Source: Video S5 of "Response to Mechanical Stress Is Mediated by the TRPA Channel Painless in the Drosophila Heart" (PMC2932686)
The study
The authors ask how the larval fly heart behaves under mechanical force, such as that from body-wall muscle contractions during crawling, and test the role of candidate genes. One is painless (pain), which encodes a cation channel of the TRPA family.

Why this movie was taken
It shows the heart of a living third-instar larva carrying pain4, a loss-of-function EP insertion in painless, for comparison with control larvae. The larva is not anaesthetised; it is stuck by its ventral side to double-faced tape, so it can contract its body and try to crawl but cannot move away. The heart-specific driver NP1029-Gal4 expresses membrane-bound GFP in the cardiac tube, seen through the transparent cuticle as bright grey on black. GFP marks the shape of the tube; it does not report calcium or electrical activity. Single panel, posterior to the right. No clock or scale bar is printed, and the frame interval is not stated.

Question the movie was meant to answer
How does the heart of a painless mutant beat while the larva is still and while it attempts to crawl?

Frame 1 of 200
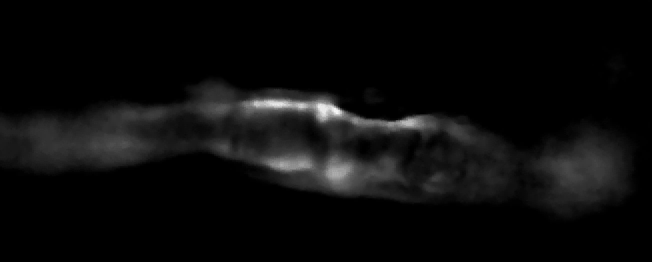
The larval heart is a tube of paired, thin cardiomyocytes running along the dorsal midline, with a wide, contractile heart chamber at the rear and a narrower aorta in front. In other work on larvae, the beat is myogenic and no direct nerve supply paces it (PMC4758921). A pacemaker, usually taken to be posterior, starts a wave of contraction that drives hemolymph toward the head, while ostia admit hemolymph during relaxation and a single pair of valve cells sits between chamber and aorta (PMC11925464). Alary muscles and other attachments tie the tube to the body wall, so crawling can stretch, bend and squeeze it. The experiment asks whether losing much of the TRPA channel Painless changes how the myocardium responds to that load.

Membrane GFP outlines a continuous tube, with two bright lateral walls around an open lumen in the middle stretch. The walls are bright and fairly close, mottled membrane signal lies across the lumen farther back, and the rear end is compact, so the chamber is probably contracting rather than filling, though one frame cannot fix the phase of the beat. Paired bright thickenings on opposite walls are probably ostial or valve cells seen edge-on. The tube narrows toward the head, perhaps near the junction with the aorta. Both ends blur because they curve out of focus, so their diameter cannot be judged. Whether the larva is resting or pushing against the tape needs later frames.

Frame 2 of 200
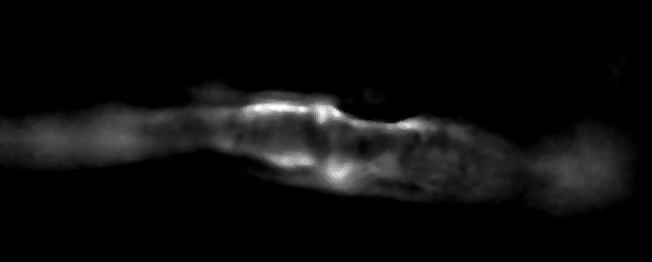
The myocardium has begun to contract, or is at least partway into a systole. In the chamber segment just ahead of the bright paired cells, the two lateral walls move toward each other, narrowing the lumen by roughly a tenth. The walls also look thicker and brighter, as expected when circular myofibrils shorten and membrane GFP is packed into a smaller circumference, although a small focus shift could add to the brightening.

The opposing walls close in while the tube as a whole stays in place. This fits the heart's own beat better than a body-wall contraction, which should drag or bend the organ. The larva therefore appears still for now.

The paired cells move inward much less, so they may be stiffer or more firmly tethered. Just behind them, a brighter patch now lies across the lumen, perhaps an ostial flap or infolding wall. One step cannot show which way the wave travels.

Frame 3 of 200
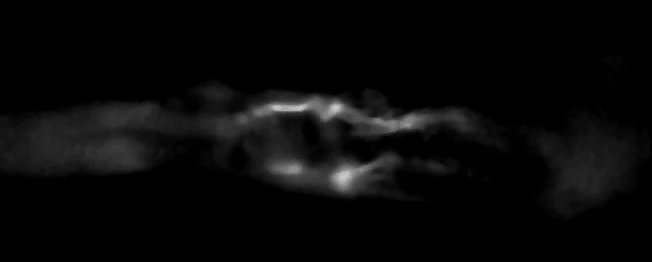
The myocardium has relaxed, and the chamber is now in diastole. Just ahead of the paired cells, the lateral walls have sprung apart by about a quarter, more than undoing the narrowing seen one frame earlier. Both walls are also thinner and dimmer, as expected when circular myofibrils lengthen and the membrane GFP spreads around a larger circumference, although some wall may also have left focus. Elastic recoil and the pull of the alary muscles probably reopen the tube.

The rear of the chamber, hazy before, now shows a wide dark lumen, so it has probably dilated too. The bright patch behind the paired cells now looks like a strand angled back from one of them, which may be an ostial or valve flap drawn aside as hemolymph enters. The paired cells separate less than the walls ahead of them, which again suggests stiffness or tethering.

The tube is not dragged along or bent, so the larva still appears at rest. This mutant heart can both contract and refill, but the frames are too widely spaced to show the wave's direction.

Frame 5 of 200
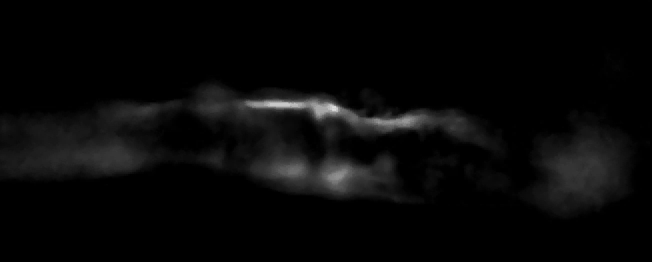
The chamber finishes filling and then probably starts its next systole from the rear. The paired cells first spread about a tenth farther apart as the lumen behind them clears to its darkest and widest. They then return to their starting separation, and hazy membrane signal reappears across the lumen between and behind them. The rear end of the heart also becomes brighter and more compact, which suggests contraction, though focus may contribute.

The segment ahead of the paired cells remains wide, and its narrow front end has opened: one wall that sloped inward now lies almost straight. Hemolymph displaced from behind probably distends this still-relaxed myocardium. This is the first hint of a posterior-to-anterior wave, but later relaxation at the front could look similar.

The paired cells move more than I first implied, so they are compliant rather than rigid. The tube shows little lengthwise shift and no bending, so the mutant heart still appears to be beating in a resting larva.

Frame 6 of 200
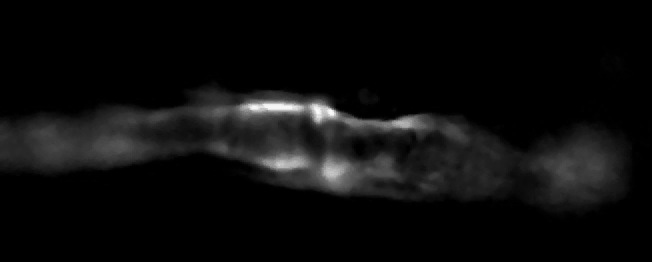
The systole that probably began at the rear has now spread into the segment ahead of the paired cells, which was still wide one frame ago. Its lateral walls close by about 15%, and both become brighter and more sharply defined as the myocardium shortens around its circumference. The narrow front end, which had just opened, closes down again. This order, rear first and front next, strengthens the case for a posterior-to-anterior wave, although the unknown frame interval prevents a speed estimate.

The paired cells also come about a tenth closer together, so they move with the wall. Behind them, mottled membrane signal replaces much of the dark lumen, probably because the dorsal or ventral wall has folded or moved into focus; the outer edge there moves little, so I cannot measure emptying. A faint band stays outside one wall as that wall pulls inward, perhaps attached pericardial tissue or out-of-focus wall.

The tube neither bends nor shifts much lengthwise, so this still looks like an intrinsic beat rather than compression by crawling.

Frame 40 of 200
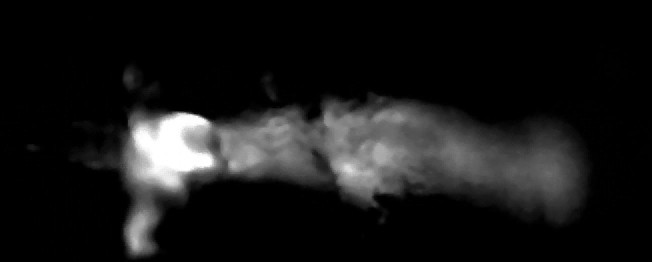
The mutant heart keeps beating as the larva attempts to crawl. Whole-heart membrane GFP peaks with each contraction, and eight contractions follow one another from frame 7 to here, 4.6 to 5.0 frames apart, with none missing.

The load has built up since about frame 15, when a bright structure with side arms slid in from the head side. It is probably a more anterior part of the heart with its alary or other attachments, carried rearward by body-wall contraction. The rear end first shifted headward and has been almost still since about frame 30, so the organ is squeezed lengthwise; over the last few frames alone it shortened by a little under a tenth. The smooth, open tube seen at rest has become mottled and creased, with a cleft across it. The myocardium has probably buckled, although a cuticle fold could distort its outline and the lost lumen could mean focus on the dorsal wall.

Just behind the bright structure, a thin waist works opposite to the chamber: it is narrowest while the heart as a whole relaxes (frames 32 and 37) and wider as it contracts (35 and 40). In other work, the valve cells between chamber and aorta seal in diastole and open in systole (PMC11925464), so the waist may be that valve, although folding could contribute.

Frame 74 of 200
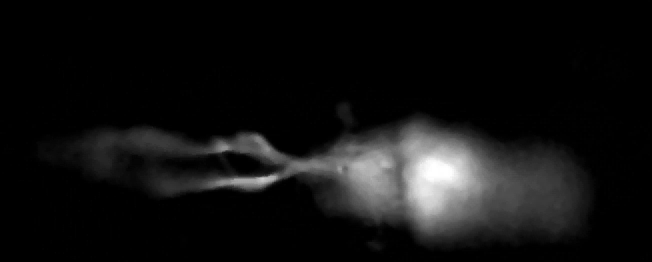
The mutant heart beats throughout the hardest part of the load. Contractions have followed every 5.1 to 5.6 frames since frame 40, about a tenth slower than at the start of the movie, without a missing beat. The front segment shows this most directly. It has unfolded from a bunched mass into a tube with two walls and a dark lumen. In the latest beat this tube dilates, then its walls close by roughly a third and membrane signal fills the lumen, then it reopens. The closure is brisk and briefly held before the walls part.

Behind this segment, the tube pinches to a narrow neck. It is open while the segment ahead contracts and its walls almost meet as that segment refills, as expected of the valve between chamber and aorta, though a twist or fold is possible. If it is the valve, the segment ahead may be aorta.

Farther back, the heart stays broad and hazy, with a crease and a bright band that persist through the beat. Body-wall contraction has probably shifted the bunching rearward, although focus contributes to the haze. The rear barely changes outline, yet its membrane signal pulses at the same period, slightly before the tissue in front, so it is probably contracting too and the wave still seems to run forward. I cannot measure how much it ejects. Without a control, Painless's role remains untested here.

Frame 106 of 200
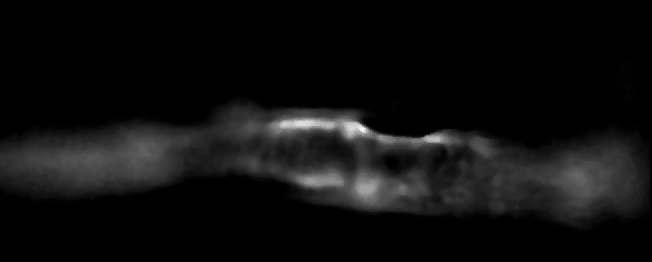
The mutant heart has regained its elongated form without stopping: contractions continue through the unfolding and speed up again, from about 5.3 frames apart under load to 4.7 or 4.8 now. The load seen at frame 74 left no standstill and no lasting deformation.

The bunched rear opened into a tube over roughly frames 79 to 91. As it did, the neck kept working against the chamber: it pinched while the heart relaxed (frames 79–80 and 84–85) and reopened as it contracted (76–78 and 81–83). This repeated cycle fits the valve that seals in diastole in other work (PMC11925464) better than a simple fold, although one wall there often leaves focus. The neck now lies in a hazy stretch and is hard to follow. The larva has probably relaxed its body wall; the heart is still settling headward by a small step per beat.

In the latest beat, the paired cells and the walls ahead of them spread by about a quarter in one quick step, widen slightly more, then close over two. The rear regains its compact systolic look while those walls are still closing, supporting a posterior-to-anterior wave. At closure, faint cross-stripes show in the wall, probably circular myofibrils. In diastole a strand again angles back from one paired cell, consistent with an ostial flap, although focus shift contributes.

Painless's role still needs the control.

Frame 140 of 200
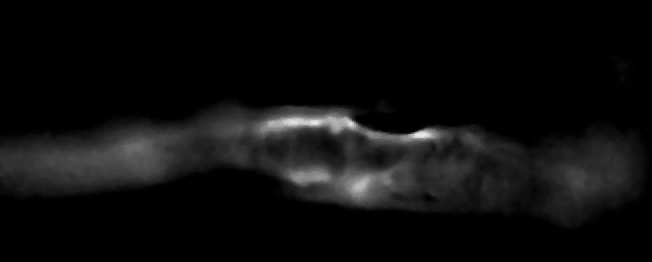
The painless mutant heart keeps a steady, resting beat. Contractions have come every 4.6 to 4.9 frames since frame 106 with none missing, nearly the same as the 4.8 frames of the opening beats. The chamber is as straight as at frame 106 and closes to the same width, so the myocardium shows no sign of dilation or slowing after the earlier load. The whole organ has crept headward by roughly a sixth of a chamber width, more slowly with time, with a small sideways shift. Its attachments or the body wall are probably still settling.

This beat again runs rear to front. After the whole chamber dilates, the rear compacts while the segment ahead of the paired cells is still wide; that segment closes a frame later. Relaxation seems to follow the same order. The rear is now dimming and spreading, and the strand angling back from one paired cell is re-forming, while the front walls remain shut. The strand therefore tracks local refilling rather than diastole of the whole heart, which fits an ostial flap opening as hemolymph enters, though focus could contribute.

The larva has stayed still: no bunching or abrupt displacement of the heart interrupts this stretch.

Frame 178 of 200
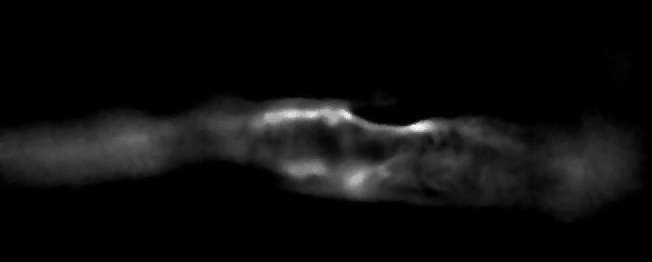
The painless mutant heart is still pumping steadily. At the same early-refilling phase, the chamber has essentially the same contracted width, wall outline and straightness as at frame 140, so the myocardium shows no lasting dilation, buckling or weakening. Contractions still come every 4.5 to 4.9 frames, with none missing and no sign of slowing.

The walls spring apart largely in one step, remain wide into the next, then close over two. The extreme rear regains most of its systolic brightness, and membrane signal starts to return behind the paired cells, while the segment ahead is still wide. This supports rear-to-front spread, and over many resting beats the rear reaches its brightness peak about half a frame before the front. The rear then dims and the ostial-like strand re-forms while the front remains contracted, as before.

The whole heart has shifted slightly sideways without bending, by about a seventh of its contracted width. Small body-wall movements or slowly settling attachments could carry it. No crawling contraction bunched the heart in this stretch.

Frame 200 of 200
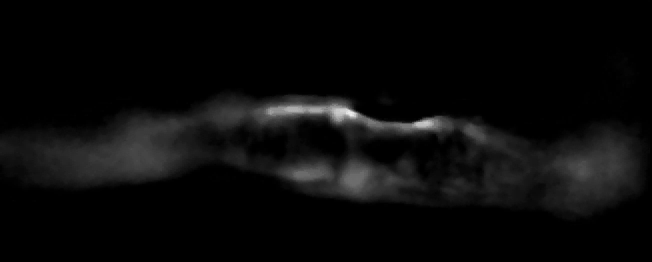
The painless mutant heart ends the movie in mid-systole, still filling and emptying every 4.7 frames or so, with no beat missing since frame 178. Its chamber stays wide for two frames, then the walls beside the paired cells close by about 15% in one step, and membrane signal returns to the lumen behind them. The ostial-like strand shortens during the wide phase, before this closure, so the flap may be moving aside or closing as filling ends.

The rear has already become compact while the hazy front end is still dim. Earlier in the interval, that front end brightened most as the rear began refilling, which again fits a rear-to-front wave, though focus contributes.

The myocardium thus shows no lasting failure after the crawling load, and it beat throughout that load. In the companion movie of a wild-type larva, a general contraction silences the heart for about eleven resting beat-lengths, with only one clear contraction in between. The contrast fits a role for Painless in linking stretch to a pacemaker brake. This one mutant movie cannot show where Painless acts, nor that the two larvae were squeezed equally.

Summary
The larval heart is a myogenic tube: circular myofibrils close the chamber, recoil and attachments reopen it, and ostia probably admit hemolymph. At the start the painless mutant heart contracts about every 4.8 frames. The rear compacts before the segment ahead (frames 5–6), and over frames 110–200 the rear reaches its brightness peak about half a frame before the front, which supports a posterior-to-anterior wave.

From about frame 15 a more anterior structure is carried rearward into view as the larva attempts to crawl. Body-wall force creases and bunches the heart (frame 40), and the bunching moves rearward (to about frame 79). Beating never stops: contractions follow one another 4.6 to 5.6 frames apart throughout, and are slowest, about 5.3 frames apart, from frame 40 to 72. The heart unfolds over about frames 79–91 and beats every 4.7 frames from about frame 95 to the end. It keeps drifting headward and sideways, rapidly at first, then slowly. Without a frame interval, rate in beats per second is unknown.

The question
The movie answers the question for this larva. At rest, the mutant heart beats regularly, every 4.7 to 4.9 frames (frames 1–30 and 95–200). During the crawling attempt it keeps beating, including entry into the load and recovery: whole-heart brightness shows 41 successive contractions with no interval longer than 5.6 frames. The front segment visibly closes and reopens near frame 74, and the bunched rear pulses at the same period. The beat slows by about a tenth under load but does not pause.

The wild-type companion movie (Video S3) behaves differently. Its resting rhythm disappears for about 80 frames of general contraction, roughly eleven resting beats, with one clear contraction in between. This contrast fits the idea that Painless is needed for the pause. It compares single larvae whose compression was not measured, and does not show which cells need Painless. The authors' captions for heart-specific knockdown (no pauses) and re-expression (pauses return) point to the heart itself; I could not resolve the knockdown rhythm under load independently.

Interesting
First, the narrow neck at the front of the chamber works opposite to the chamber: it pinches as the heart relaxes and opens as it contracts, clearest in frames 74–85 and already suggested at frames 32–40. In other work, the larva's single valve pair between chamber and aorta seals in diastole and opens in systole (PMC11925464), so this is probably that valve, working even under load. Confidence is moderate, because one wall often leaves focus. A valve-cell marker and injected tracer would test it.

Second, an ostial-like strand behind the paired cells re-forms while the front is still contracted (frames 140 and 178). It may be a flap opening during local refilling. I am moderately confident of the timing, less of its identity, because focus also changes. Fast volumetric imaging with an ostial-cell marker and tracer particles could test inflow.

Third, the beat slows by about a tenth under load and recovers by about frame 85. Some mechanical sensitivity may remain, through residual Painless or another route, or compression may simply slow each contraction. Confidence in the slowing is moderate, since few frames sample each beat, but it holds over many beats and for both peaks and troughs. Faster imaging with a calcium reporter during calibrated compression, in mutant, control and rescued larvae, would test this.

